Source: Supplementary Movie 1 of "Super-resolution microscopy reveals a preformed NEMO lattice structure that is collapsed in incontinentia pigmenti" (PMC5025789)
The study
The authors use super-resolution light microscopy in human and mouse cells to examine how NEMO, the regulatory subunit of the IKK complex in the NF-κB pathway, is organised near the cell membrane, and test how this relates to signalling and to the genetic disease incontinentia pigmenti.

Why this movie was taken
It is the live-cell counterpart of images of fixed, antibody-labelled cells. The cell is a NEMO-defective fibroblast from a patient (IP GR, rearrangement of NEMO exons 4–10), transiently transfected with NEMO fused to GFP; no stimulation is mentioned for this movie. The only marker is GFP-NEMO, in a black-red-yellow-white scale (brighter apparently means more signal). Left: TIRF, which lights only the region near the coverslip (scale bar 5 µm). Middle: fourth-order SOFI reconstruction, computed from fluorescence fluctuations, about 80–100 nm resolution (5 µm). Right: two enlarged insets of the boxed areas in the middle panel (1 µm). Ten frames; the printed clock runs from 0 to 9 sec, so probably 1 s apart.

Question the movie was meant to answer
How is GFP-NEMO arranged near the membrane of a living cell, and does the arrangement change, or not, over several seconds?

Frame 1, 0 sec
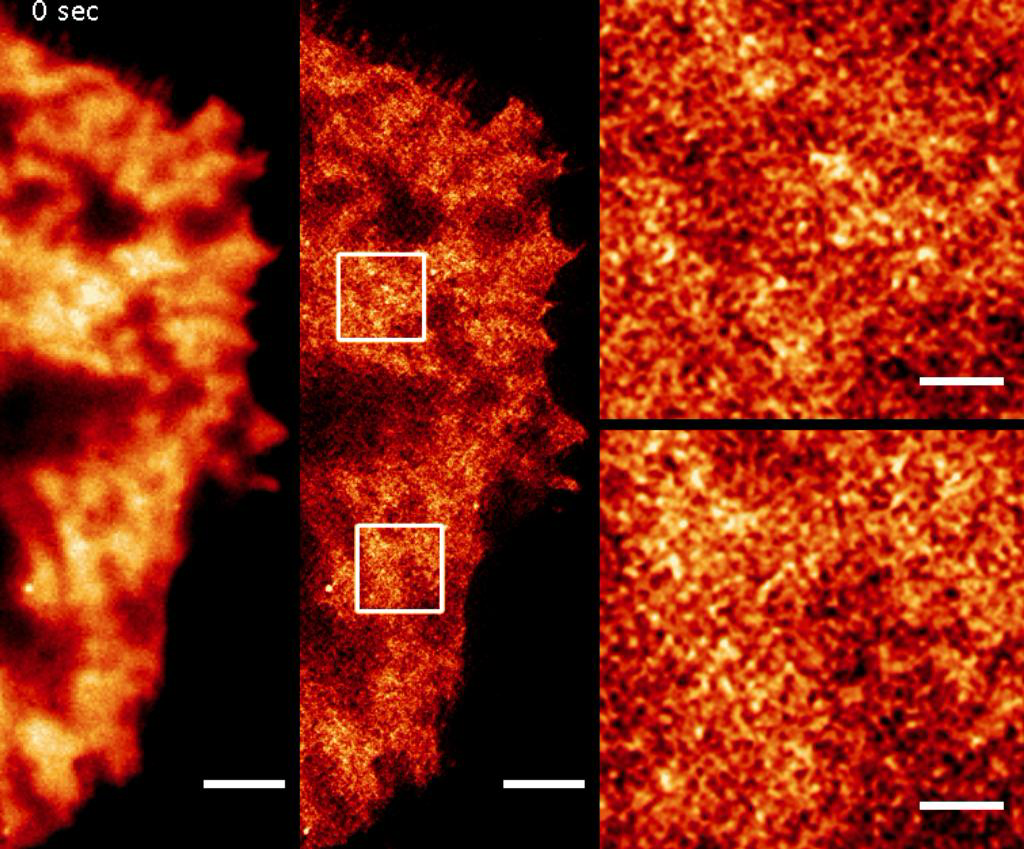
NEMO is the scaffold and regulatory subunit of the IKK complex. It holds the kinases IKKα and IKKβ and binds ubiquitin chains; in other work, IL-1 or TNF receptors trigger the building of such chains, gathering NEMO into bright puncta that contain active IKK (PMC9402427), which marks IκBα for destruction and releases NF-κB. This patient's fibroblast lacks functional NEMO of its own, so the GFP fusion should be its main working copy, though transient transfection may raise it above the normal level.

With no stimulus mentioned, the cell appears to be at rest. GFP-NEMO is spread along the whole adherent underside, out to the pointed protrusions at the cell margin, rather than gathered into many discrete puncta. Only a handful of compact spots stand out in both TIRF and SOFI: two clear ones, beside the lower area and at the cell's lower end, and fainter ones beside the upper area and near the margin. The broad dim areas in TIRF are probably places where the membrane arches off the coverslip or organelles exclude cytosol.

At SOFI resolution this seemingly smooth pool breaks into a dense mottle of short, curved, partly joined segments with small NEMO-poor gaps, its grain about 100 nm, as fine as the method can resolve. That could be a preassembled NEMO network, but freely diffusing protein plus reconstruction noise can look similar. The test is whether the same segments and gaps persist over the coming seconds.

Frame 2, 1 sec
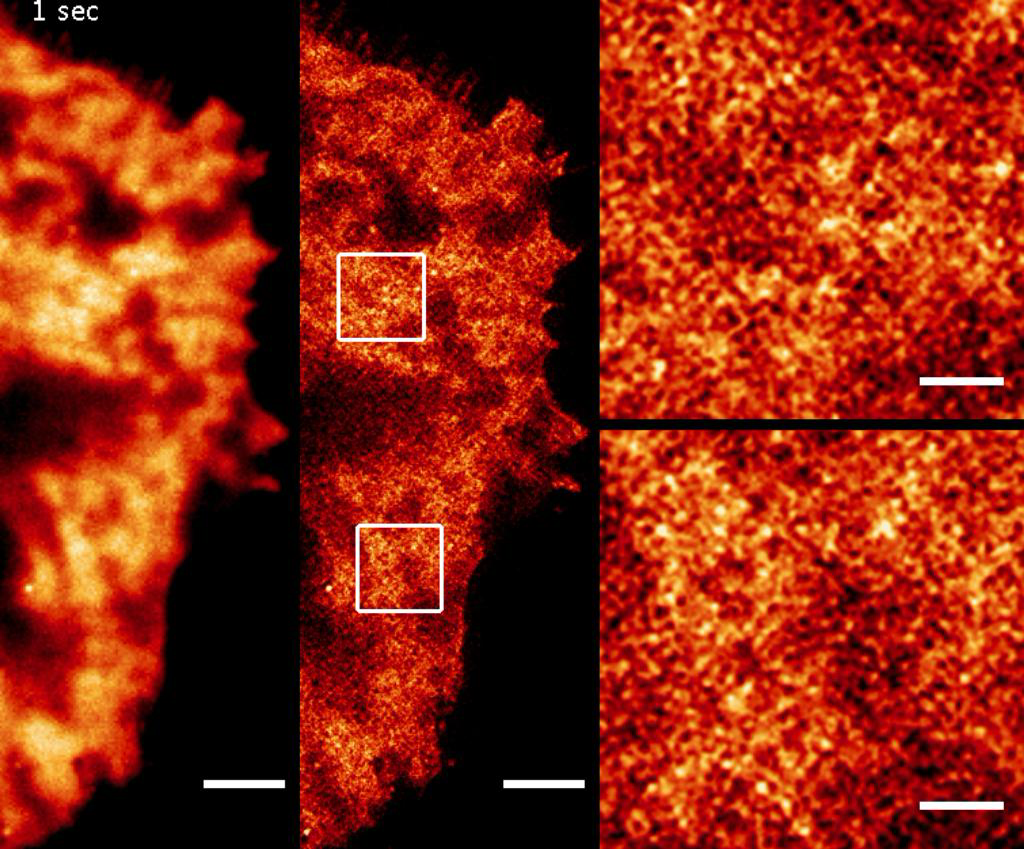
Over this second the cell keeps its overall distribution of near-membrane NEMO, while the fine pattern within it is redrawn. The TIRF-visible NEMO-rich areas, dim areas and marginal protrusions stay in place, so the resting cell shows no sign of recruiting NEMO or gathering it into new puncta. In the enlarged areas, micrometre-wide richer and poorer zones also persist, but at the 100 nm scale the two patterns match barely, if at all, better than misaligned images would; in the lower area, for instance, a small bright clump appears where none stood out before.

This gives no support to a rigid network held still at the 100 nm scale. GFP-NEMO may be mobile, since a cytosolic complex could diffuse well beyond 100 nm in a second, but fourth-order SOFI noise alone could also reshuffle the mottle. The compact spots beside the lower area, beside the upper area and at the cell's lower end all reappear in the same places, so a dense, stationary assembly can be recovered from one reconstruction to the next. The faint spot near the margin has weakened in both views, so not every spot is fixed.

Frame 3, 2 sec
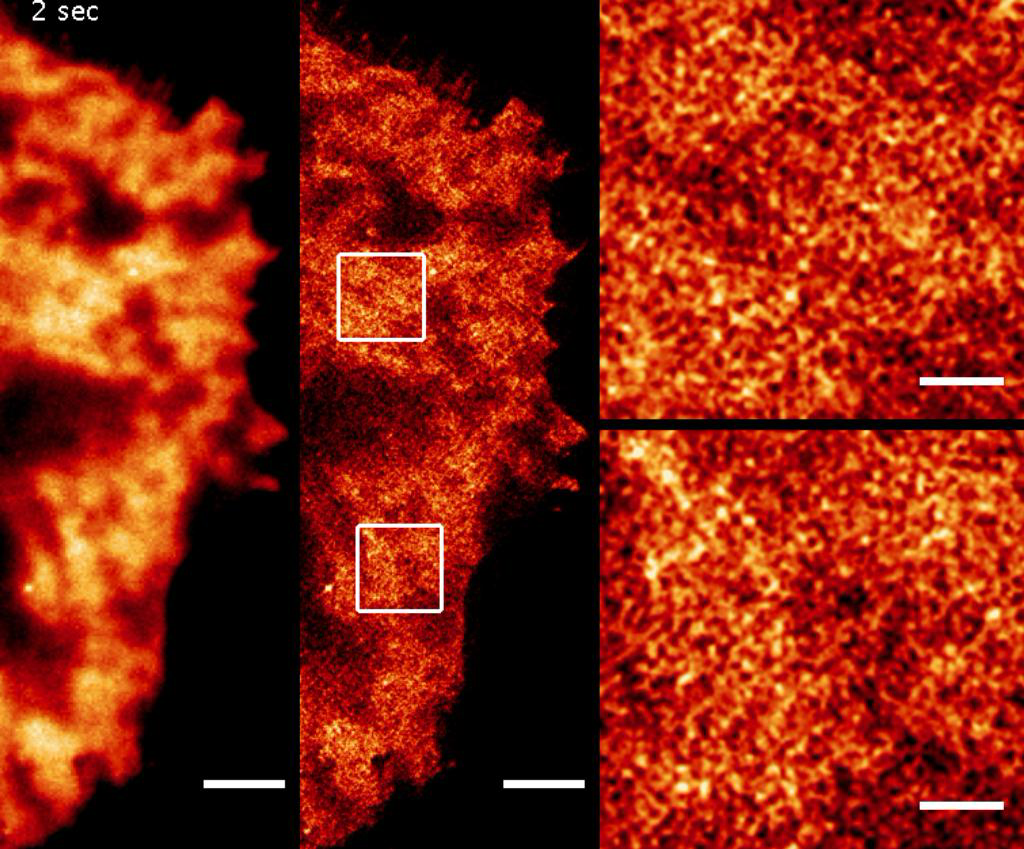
The cell still keeps most of its near-membrane NEMO in a dispersed, resting pool, and the fine pattern is redrawn again. In the lower enlarged area, the small clump that stood out a second ago is no longer recognisable, while brighter strands now run through a different corner. That clump was therefore not a lasting assembly, and the new strands cannot be called a structure unless they persist. Richer and poorer zones about a micrometre wide do persist, which fits mobile GFP-NEMO or reconstruction noise better than a fixed lattice.

Compact spots behave differently. The one beside the lower area and the one just outside the upper area both stay put with nearly constant contrast, in TIRF as well as SOFI, so neither is a reconstruction artefact. Each may be a small NEMO cluster or a NEMO-carrying vesicle held near the membrane. The spot at the cell's lower end is weakening, as if its NEMO were dispersing or its carrier leaving the TIRF layer. A few such spots do not amount to the many puncta reported after cytokine stimulation.

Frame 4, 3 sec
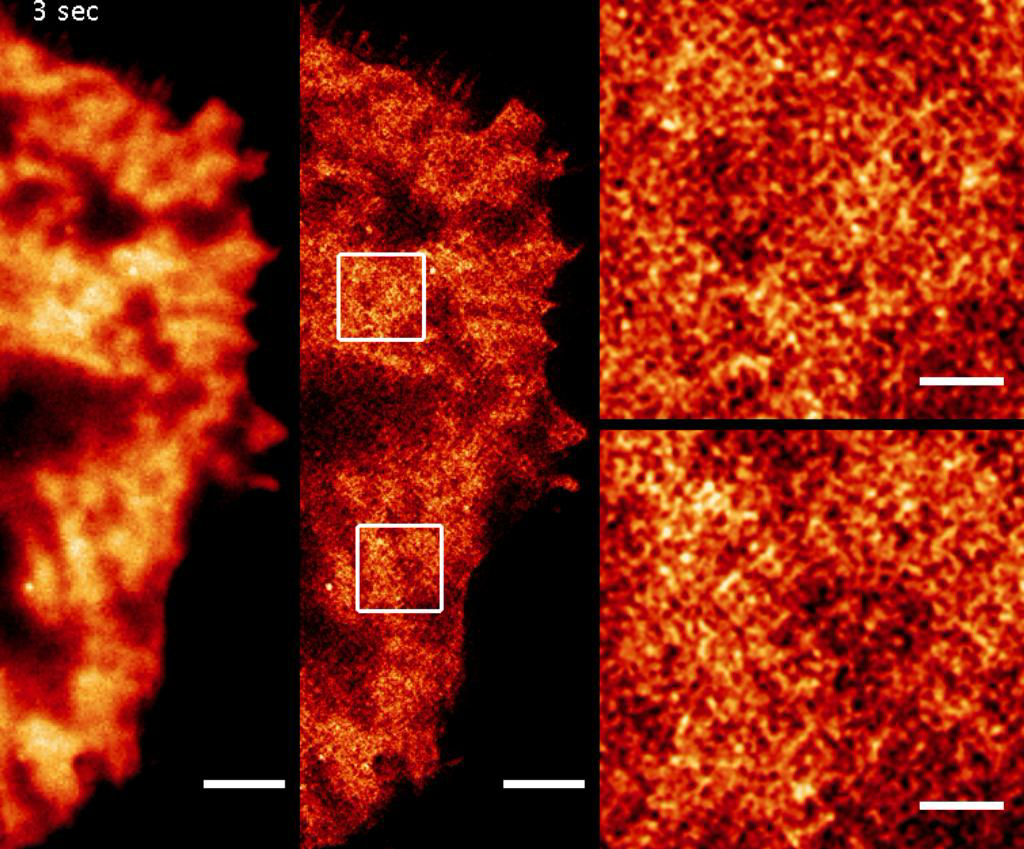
The resting cell still holds its near-membrane NEMO as a dispersed pool, but its compact spots are exchanging at the cell's lower end. The spot present there since the start has gone from both TIRF and SOFI, while another has become clear almost 5 µm away, still in that end of the cell. Vesicles or small clusters moving in and out of the TIRF layer would do this; they are probably different objects, since nothing is seen crossing between the two places.

The strands that crossed one corner of the lower area a second ago can no longer be traced. A diffuse brighter patch now lies nearby, but with a different outline, so those strands were not lasting NEMO filaments. What does carry over is coarser: the NEMO-poor zone near the middle of that area stays roughly in place while its fine texture is redrawn. Local membrane height or an organelle excluding cytosol could hold such a zone steady while NEMO exchanges through it.

The spot beside the upper area is unchanged, and the one beside the lower area has dimmed slightly and shifted by little more than 0.1 µm. Such slow objects suggest tethered assemblies, such as small NEMO clusters or docked vesicles. GFP alone cannot tell whether they contain ubiquitin or active IKK.

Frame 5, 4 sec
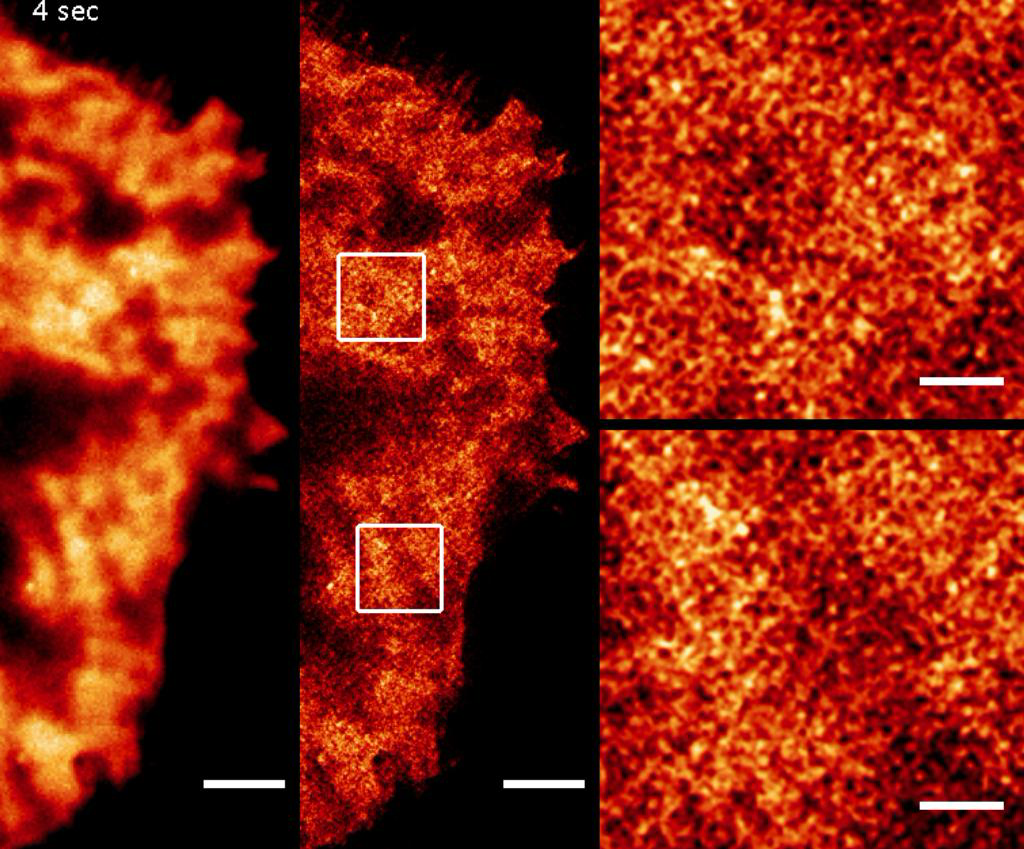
The resting cell keeps its near-membrane NEMO as a dispersed pool, and its margin and TIRF-scale richer and poorer areas barely change. In the lower area, the brighter patch from a second ago is still in place, and so is the NEMO-poor zone in the middle, but the fine segments are redrawn in both. The local amount of NEMO therefore outlasts its fine arrangement, as expected if mobile GFP-NEMO exchanges through regions set by membrane height or organelles. Reconstruction noise could still account for much of the redrawing.

The long-lived spot beside the lower area has become weaker in TIRF, and dimmer and less compact in SOFI, though it has moved by no more than about 0.2 µm since the start. This qualifies my earlier picture of a stable, stationary assembly: it is probably easing away from the coverslip, as a vesicle might, or losing NEMO. The spot beside the upper area keeps its TIRF contrast over the same second, and the newer one at the cell's lower end stays too, so a focus change of the whole field is an unlikely cause.

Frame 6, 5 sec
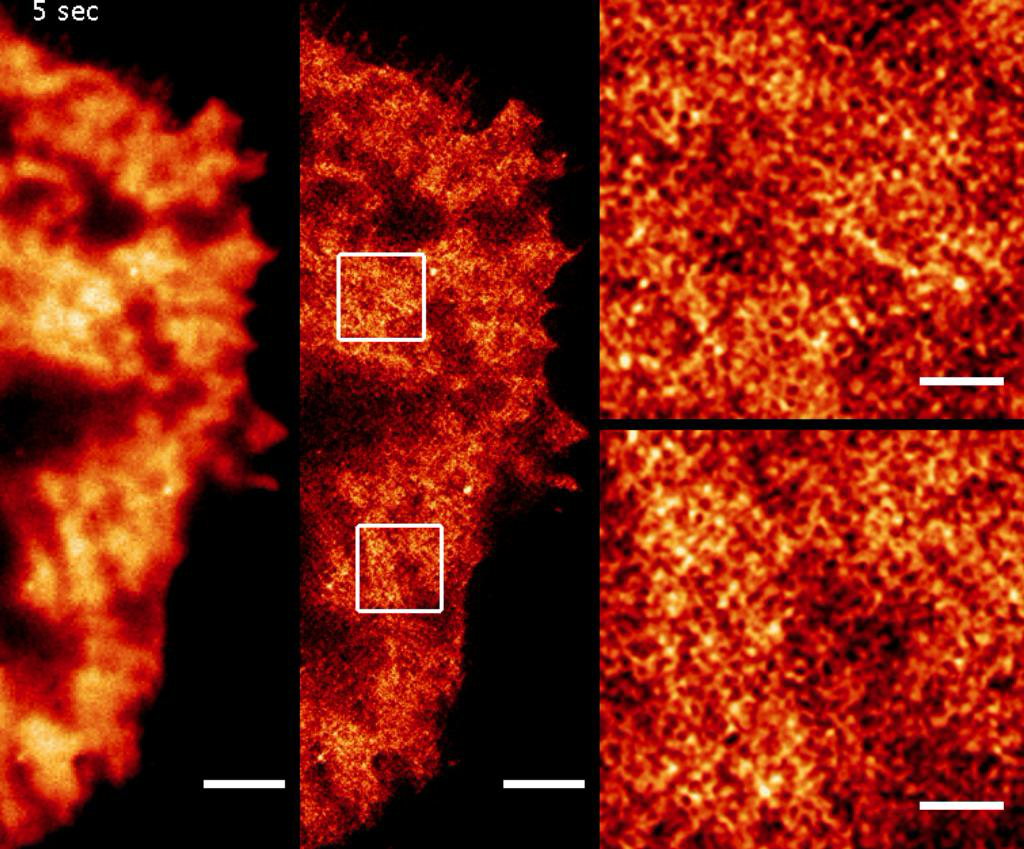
The resting cell still keeps nearly all its near-membrane NEMO dispersed, but its few compact spots are turning over, each independently. The spot beside the lower area has faded further, to about half its starting TIRF contrast, and remains as a faint point in SOFI. The one beside the upper area is steady, the one at the cell's lower end has strengthened, and a new spot has appeared near the cell margin, a few micrometres from the lower area. A gradual fade lasting seconds beside a sudden arrival suggests at least two processes: slow withdrawal from the TIRF layer or slow loss of NEMO in one spot, and probably a vesicle or small mobile cluster reaching the layer in the other. Assembly on the spot is possible, but one new spot in a second, without stimulation, is not a signalling response.

In the upper area, the small bright clump is gone, and an oblique chain of segments about a micrometre long now crosses a NEMO-rich zone. It must persist to count as a filament. The NEMO-poor zone in the lower area looks deeper in roughly the same place, while the fine mottle around it is redrawn.

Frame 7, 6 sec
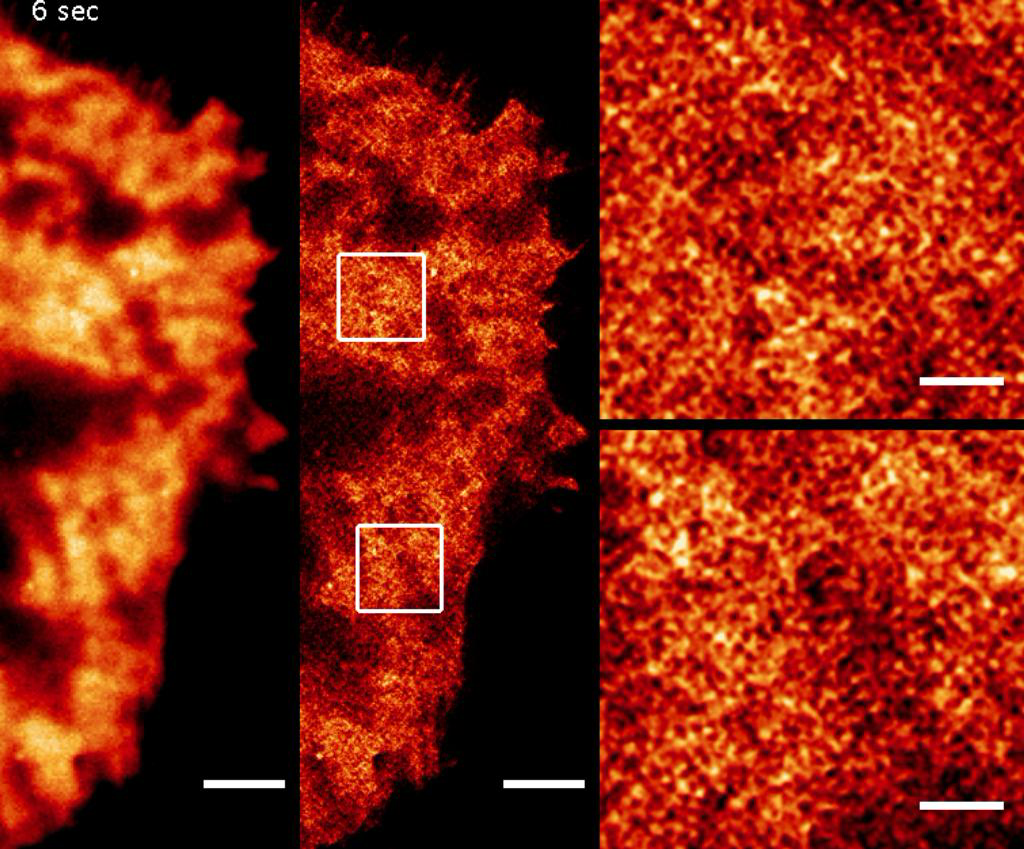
The resting cell keeps its near-membrane NEMO dispersed. The spot that appeared near the margin a second ago is still detectable in both TIRF and SOFI, but weaker and displaced by roughly 0.2–0.3 µm. It therefore moves and dims together, as a vesicle or small mobile cluster passing through the near-membrane layer would, rather than growing as a signalling assembly should. The spot beside the upper area stays in place in both views, so that one is more likely tethered or docked, and the fading spot beside the lower area lingers as a faint point.

The oblique chain in the upper area cannot be traced any more, so it fails the persistence test for a filament. In the lower area, the NEMO-poor zone remains, but its deepest part now lies toward its opposite end, with short curved segments beside it. An excluding organelle or membrane fold shifting slightly could do this, as could reconstruction noise within a generally dim zone. The zone outlasts its internal detail, again giving no sign of a fixed lattice.

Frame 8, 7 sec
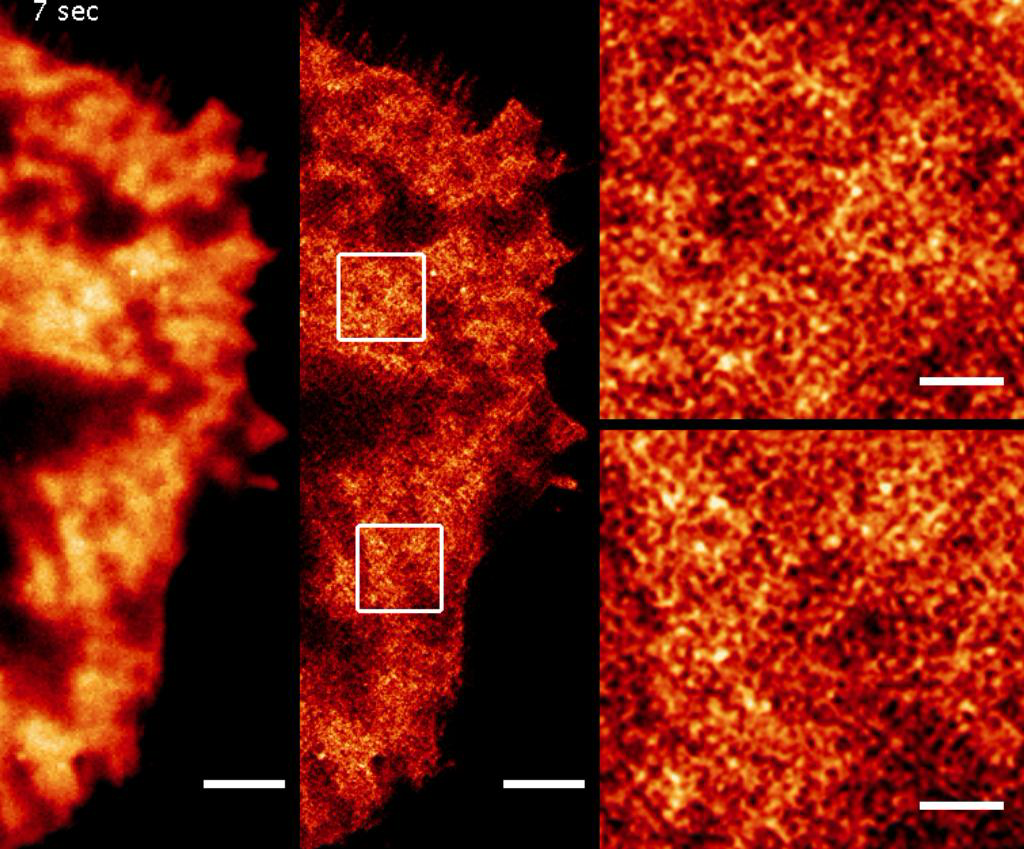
The resting cell still holds its near-membrane NEMO as a dispersed pool, with almost no change in its adherent outline, while individual spots come and go. The mobile spot near the margin has now left both TIRF and SOFI after about two seconds. The spot beside the lower area, fading since about 3 sec, no longer stands out in SOFI and is barely detectable in TIRF. The spot beside the upper area holds both its position and its contrast, so it is probably tethered, and a faint new one appears about 2 µm from it. The spots' separate histories point to individual vesicles or small clusters rather than to a cell-wide recruitment of NEMO.

In the upper area, the compact clump that stood out a second ago is gone, and a patch about half a micrometre across has deepened within a zone that has been NEMO-poor since early in the movie, while the richer zone beside it persists with redrawn segments. In the lower area, NEMO-rich zones remain on either side near its upper edge, but the poor zone between and below them is shallower and its darkest part has shifted again. That back-and-forth looks more like fluctuation within a dim region than an excluding organelle moving steadily, so I put less weight on the shift I noted a second ago.

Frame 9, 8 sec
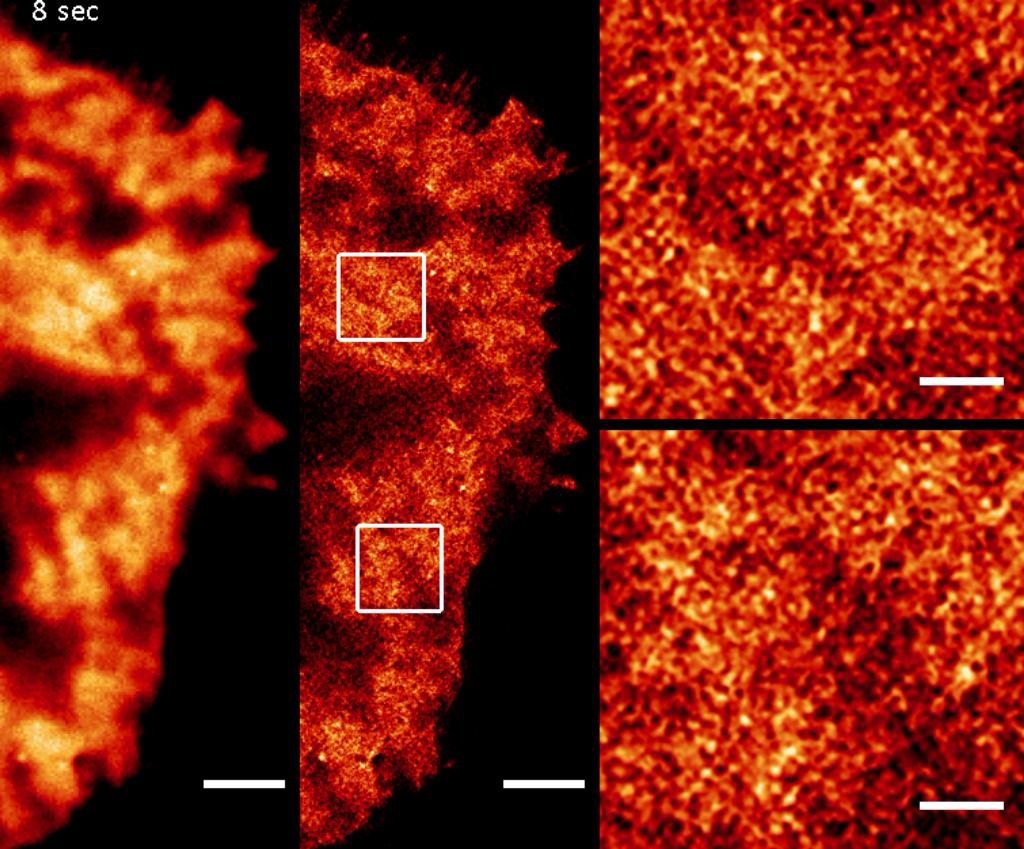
The resting cell keeps its dispersed near-membrane NEMO pool, while compact spots keep coming and going within it. Near the margin, a spot again stands out in both TIRF and SOFI, within about 0.4 µm of where one appeared at 5 sec, and a second, fainter one shows between 2 and 3 µm away. The first may be the same vesicle or small cluster re-entering the TIRF layer, or a different one. The spot beside the upper area stays in place with nearly the same contrast, as a tethered object would, and the one at the cell's lower end has gained contrast. The spot that had been fading beside the lower area can no longer be told from the surrounding pool.

In the upper area, the NEMO-poor patch is already shallower, though one bright point in the richer zone reappears little more than 100 nm from its previous place. A single match could be chance. In the lower area, the poor zone is somewhat deeper and a poor patch returns at the upper edge, where similar ones came and went earlier, while most segments are redrawn. Mobile NEMO plus reconstruction noise remains the simplest explanation.

